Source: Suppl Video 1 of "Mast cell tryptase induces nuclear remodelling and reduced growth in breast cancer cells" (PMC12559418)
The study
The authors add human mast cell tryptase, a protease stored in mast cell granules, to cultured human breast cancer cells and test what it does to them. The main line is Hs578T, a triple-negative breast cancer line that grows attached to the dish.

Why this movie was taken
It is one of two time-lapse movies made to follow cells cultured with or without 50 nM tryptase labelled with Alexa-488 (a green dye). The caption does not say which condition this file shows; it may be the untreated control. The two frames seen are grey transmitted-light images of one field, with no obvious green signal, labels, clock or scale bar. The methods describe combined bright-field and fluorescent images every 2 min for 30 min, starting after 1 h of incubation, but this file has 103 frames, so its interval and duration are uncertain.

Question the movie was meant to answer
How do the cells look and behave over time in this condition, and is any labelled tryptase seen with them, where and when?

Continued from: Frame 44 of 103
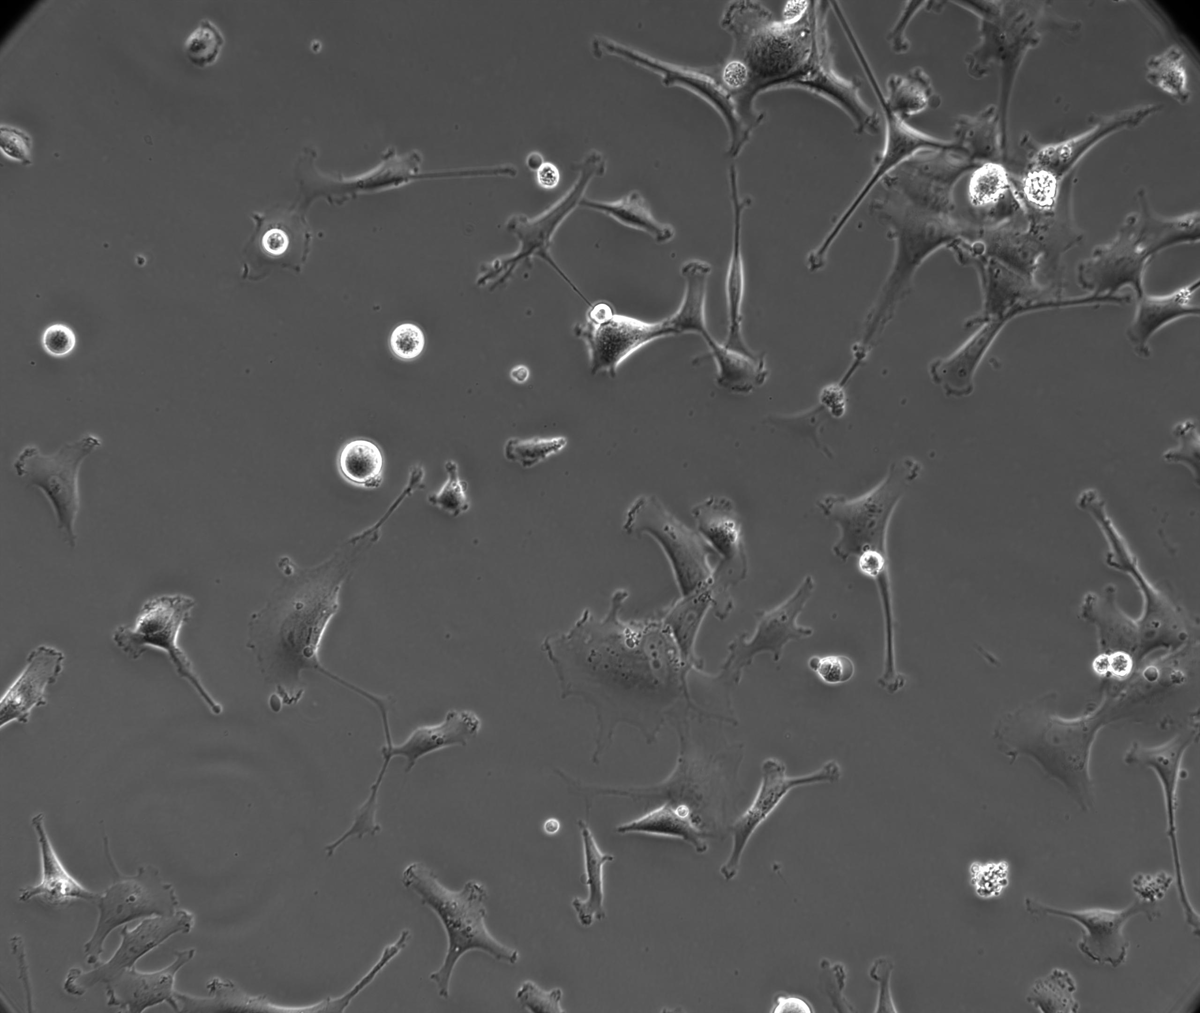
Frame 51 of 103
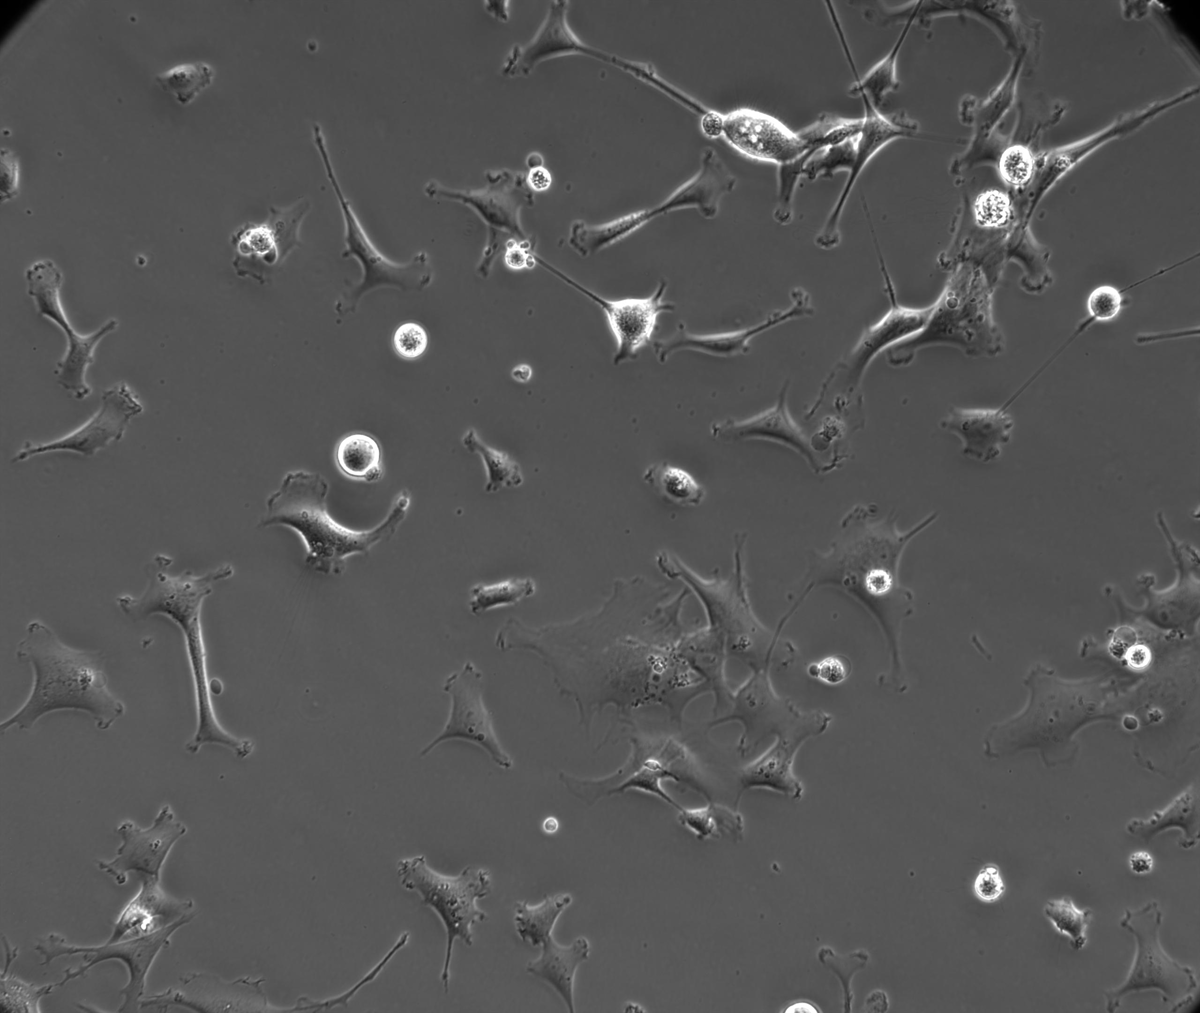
Proliferation is outpacing visible death in this interval. One of the two upper-left cells that rounded by frame 41 is a doublet at frame 45, and its progeny have respread by frame 50, so its rounding was mitotic. A lower-centre cell is round at frame 45, a doublet at frame 49 and two spreading daughters at frame 51, in keeping with cortical rounding, ring constriction and readhesion. The other upper-left cell is a smooth sphere until frame 49, then becomes lobed and blistered from frame 50 without clear cleavage, so its fate is open. On the right, a sphere held by thin retraction fibres may be entering mitosis.

A cell stretched along a strand in the upper centre loses its upper anchor by frame 45, recoils within a frame and respreads, which shows how much tension its adhesions carried. A nearby cell rounds through frame 49, then turns angular again on its anchors from frame 50 while staying thick and undivided, so it has regained some pull but has not respread.

The blebbed lower-right cell shrinks to a compact bright body, strengthening the apoptosis reading. The two long-round cells still do not cleave. No labelled tryptase is evident.

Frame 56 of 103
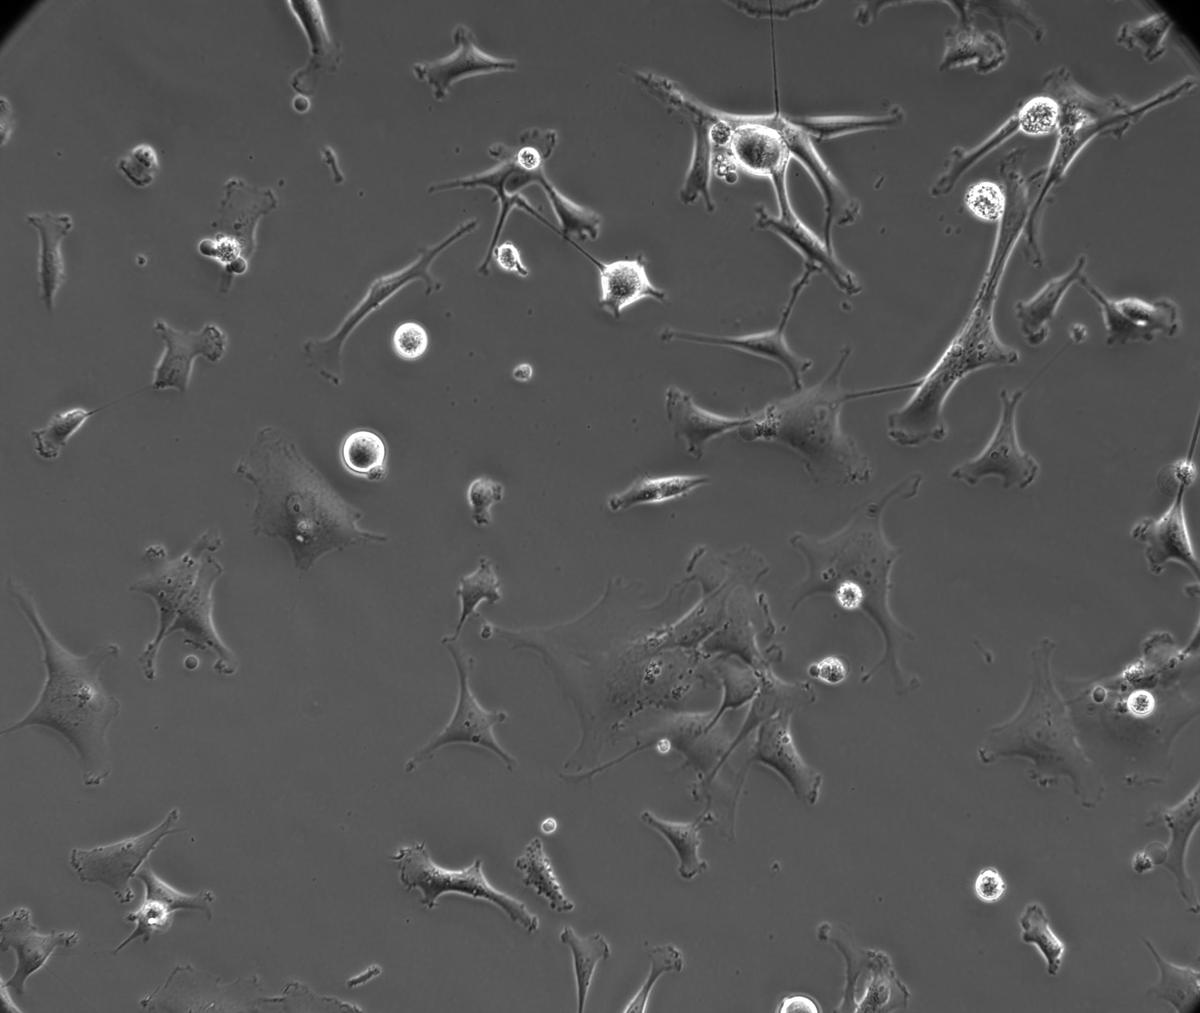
The cells keep completing mitosis, and the sphere suspended by retraction fibres on the right proves to have been mitotic. It elongates at frame 52, is a doublet at frame 53, and by frame 55 two daughters are flattening and regrowing protrusions, so cleavage and readhesion are quick at this sampling.

Migration again depends on how long rear adhesions hold. Below the upper-right cluster, a spindle cell crawls off its flat neighbour and opens into a broad lamella by frame 53, while its rear draws out into a thin tether still present at frame 56. The neighbour itself lengthens into a thick stalk toward the cluster, probably under its own traction. At left, a dumbbell-shaped cell shortens between frames 53 and 55 into a compact, branched form, as expected if one end detached under myosin tension. The crescent cell flattens broadly.

The thick upper-centre cell rounds up beside small vesicles, its fate open. The two long-round cells, the rough cluster cells and the lobed upper-left cell remain uncleaved. No labelled tryptase is evident.

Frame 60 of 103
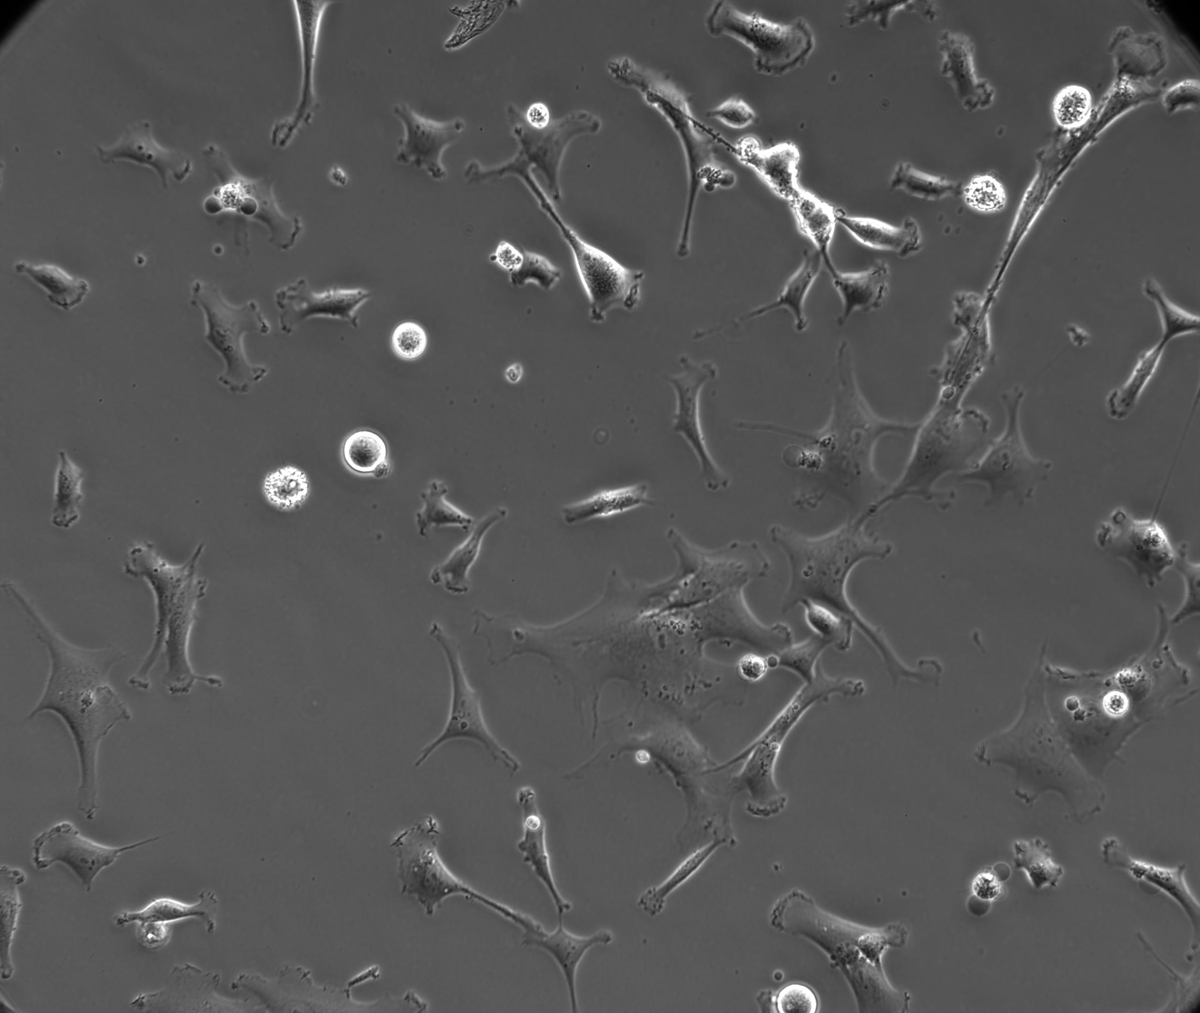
The cells are contracting in two ways that look alike at first. The swollen cell in the upper-centre cluster stays round through frame 59, with a faint dark band across it that is possibly a metaphase plate. By frame 60 it is two bright bodies in line with a constriction between them, so it is probably in cytokinesis. A broad flat cell beside the large round cell instead collapses to a rough, granular sphere within one frame, by frame 57, and does not cleave. Loss of adhesion under cortical contraction, perhaps an early death, fits better than mitosis, but fast mitotic rounding is still possible.

The angular round cell left of the cluster respreads undivided into a teardrop, so its contraction was reversible. At right-centre, a small cell leaves its flat neighbour while others crawl together, joined by short bridges. The lower-right compact body carries smooth blisters by frame 60, in keeping with late apoptosis. The long-round cells remain uncleaved, and no labelled tryptase is evident.

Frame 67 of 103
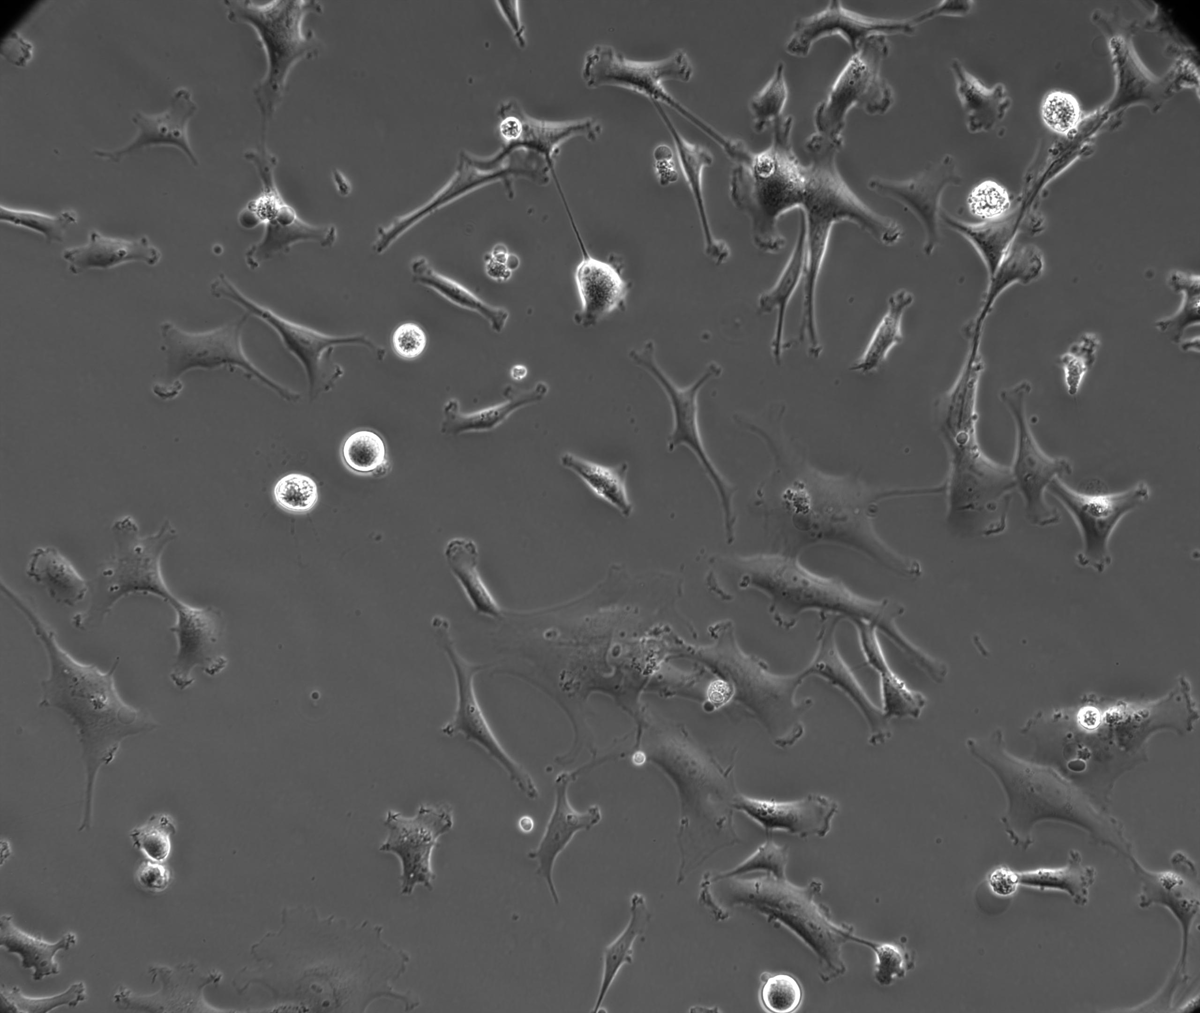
The cells are respreading, dispersing and making new contacts, with no new clear division. The two bright bodies of the upper-centre cluster flatten between frames 63 and 65 into a broad mass with long arms. This fits readhesion after mitosis, but separate daughters cannot be resolved, so cytokinesis remains only probable. Two spindle cells leave this cluster: one becomes independent below it, the other crawls to the upper-right stalk, as expected of mesenchymal cells with weak, short-lived contacts.

The teardrop cell contracts within one frame yet keeps a tether to its flat neighbour. At lower centre, the tether from the fan-shaped cell is lost by frame 65.

The small bright pair in the upper left-centre becomes a cluster of rounded lobes by frame 67, probably late apoptotic blebbing. The sphere that collapsed by frame 57 shrinks and smooths without cleaving, making ordinary mitosis less likely. At lower left, a spindle cell rounds beside an existing round body, imitating a division. No labelled tryptase is evident.

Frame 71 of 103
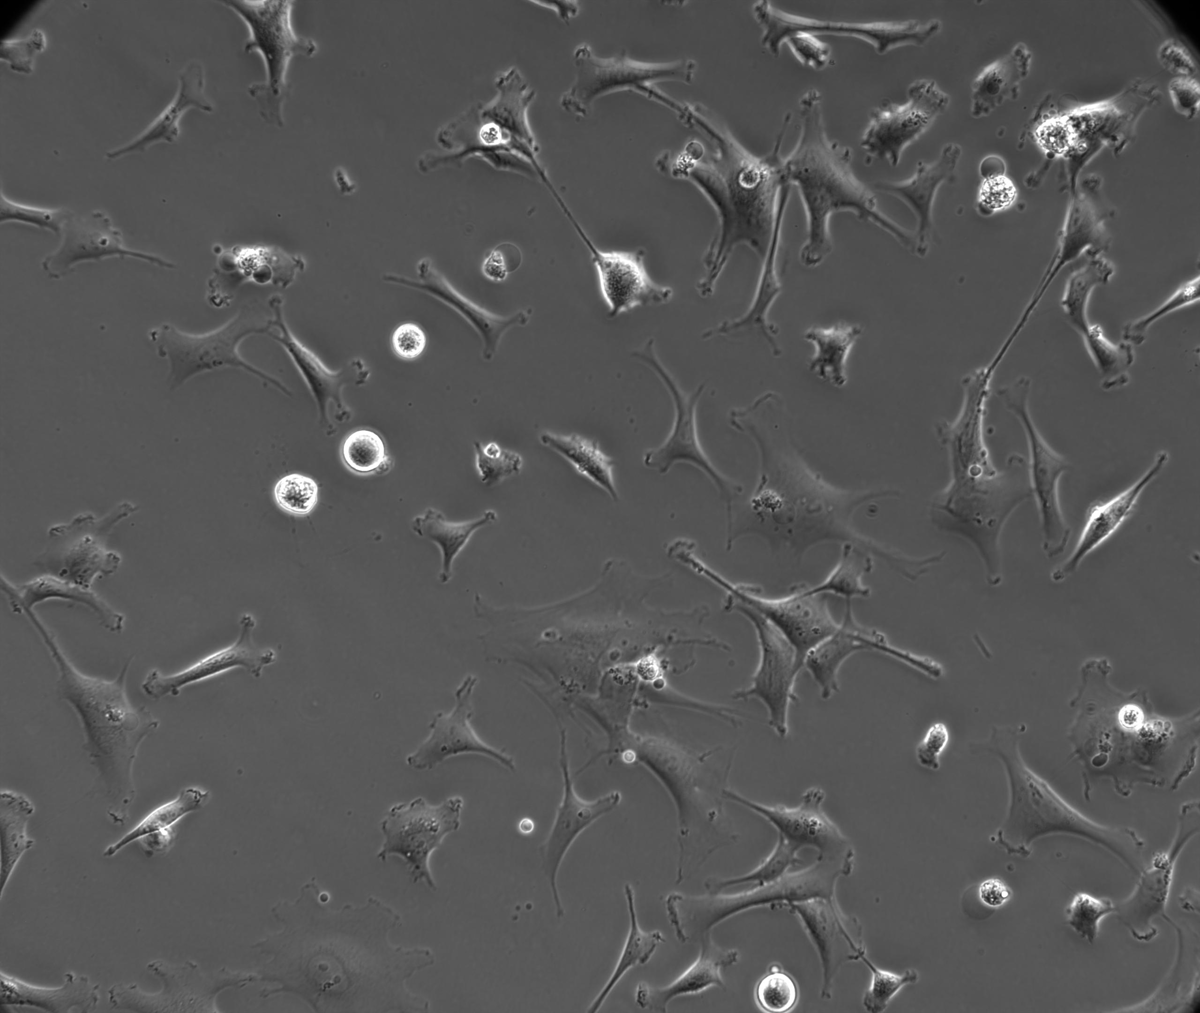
Death is advancing in a few cells while their neighbours keep crawling, and I see no clear new division. The rough, round cell beside the upper-right stalk loses contact by frame 69, then inflates one large, smooth, pale blister by frame 71. The lobed cluster in the upper left-centre likewise becomes a compact granular body with a pale balloon. Such ballooning suggests secondary necrosis: after apoptosis, gasdermin pores can open the membrane, so it swells and balloons (PMC5216131).

Living cells also meet this debris. At centre-left a contracting cell meets a small round body and by frame 71 carries it; in the upper centre a spindle cell reaches a blistered fragment. They may be sticking or engulfing; focus cannot separate these.

At left, two cells that had lain together pull apart, joined by a thin bridge at frames 68 and 69 that is gone by frame 70. They are probably the overlapped daughters of the former star-shaped cell, so its cytokinesis probably succeeded.

The lower-left cell that rounded respreads by frame 68, confirming no division. The right-hand stalk thins to a tether as its cells move apart. The two long-round cells are unchanged, and no labelled tryptase is evident.

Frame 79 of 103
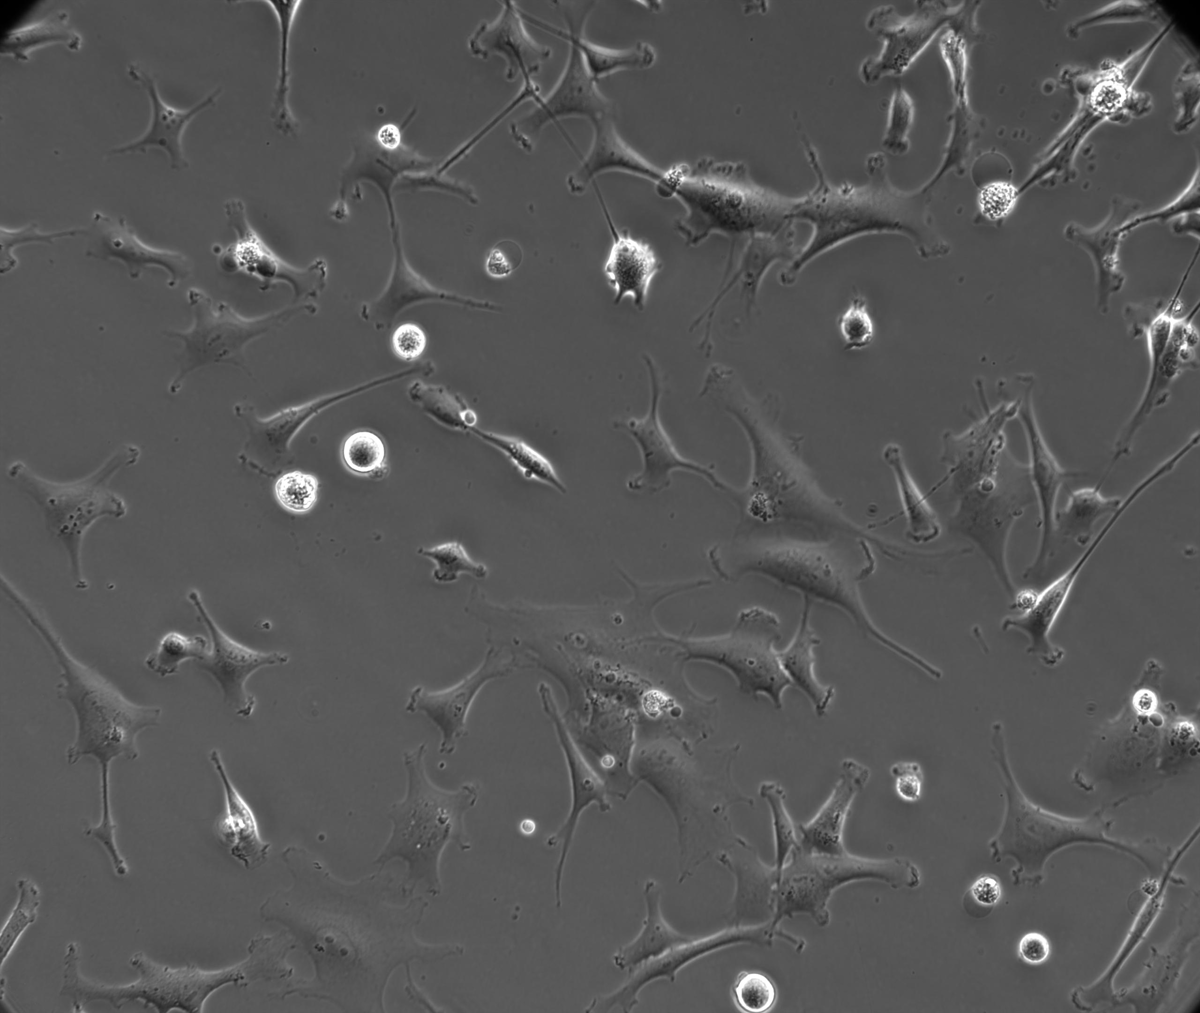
The living cells keep pulling free and crawling, while the dead ones are moved around or left behind; no clear new division occurs. The long stalk on the right thins and holds through frame 76, then is gone by frame 78, leaving short retraction fibres on the flat cell. Traction by the departing partner probably overcame the last adhesion.

The centre-left cell still carries its small round body as it crawls end to end with a spindle cell, and the upper-left cell takes its bright body along as it moves left. Such co-movement shows firm attachment or engulfment rather than chance overlap. An arm from the upper-right cluster also reaches the ballooned cell by frame 74 and stays against it.

At lower right a small cell spreads, then rounds by frame 76 and is a smooth sphere by frame 79, fate open. The small cell right of centre alternates between round and elongated without dividing. At left, two touching cells come from convergence, not cleavage. The two long-round cells are unchanged, and no labelled tryptase is evident.

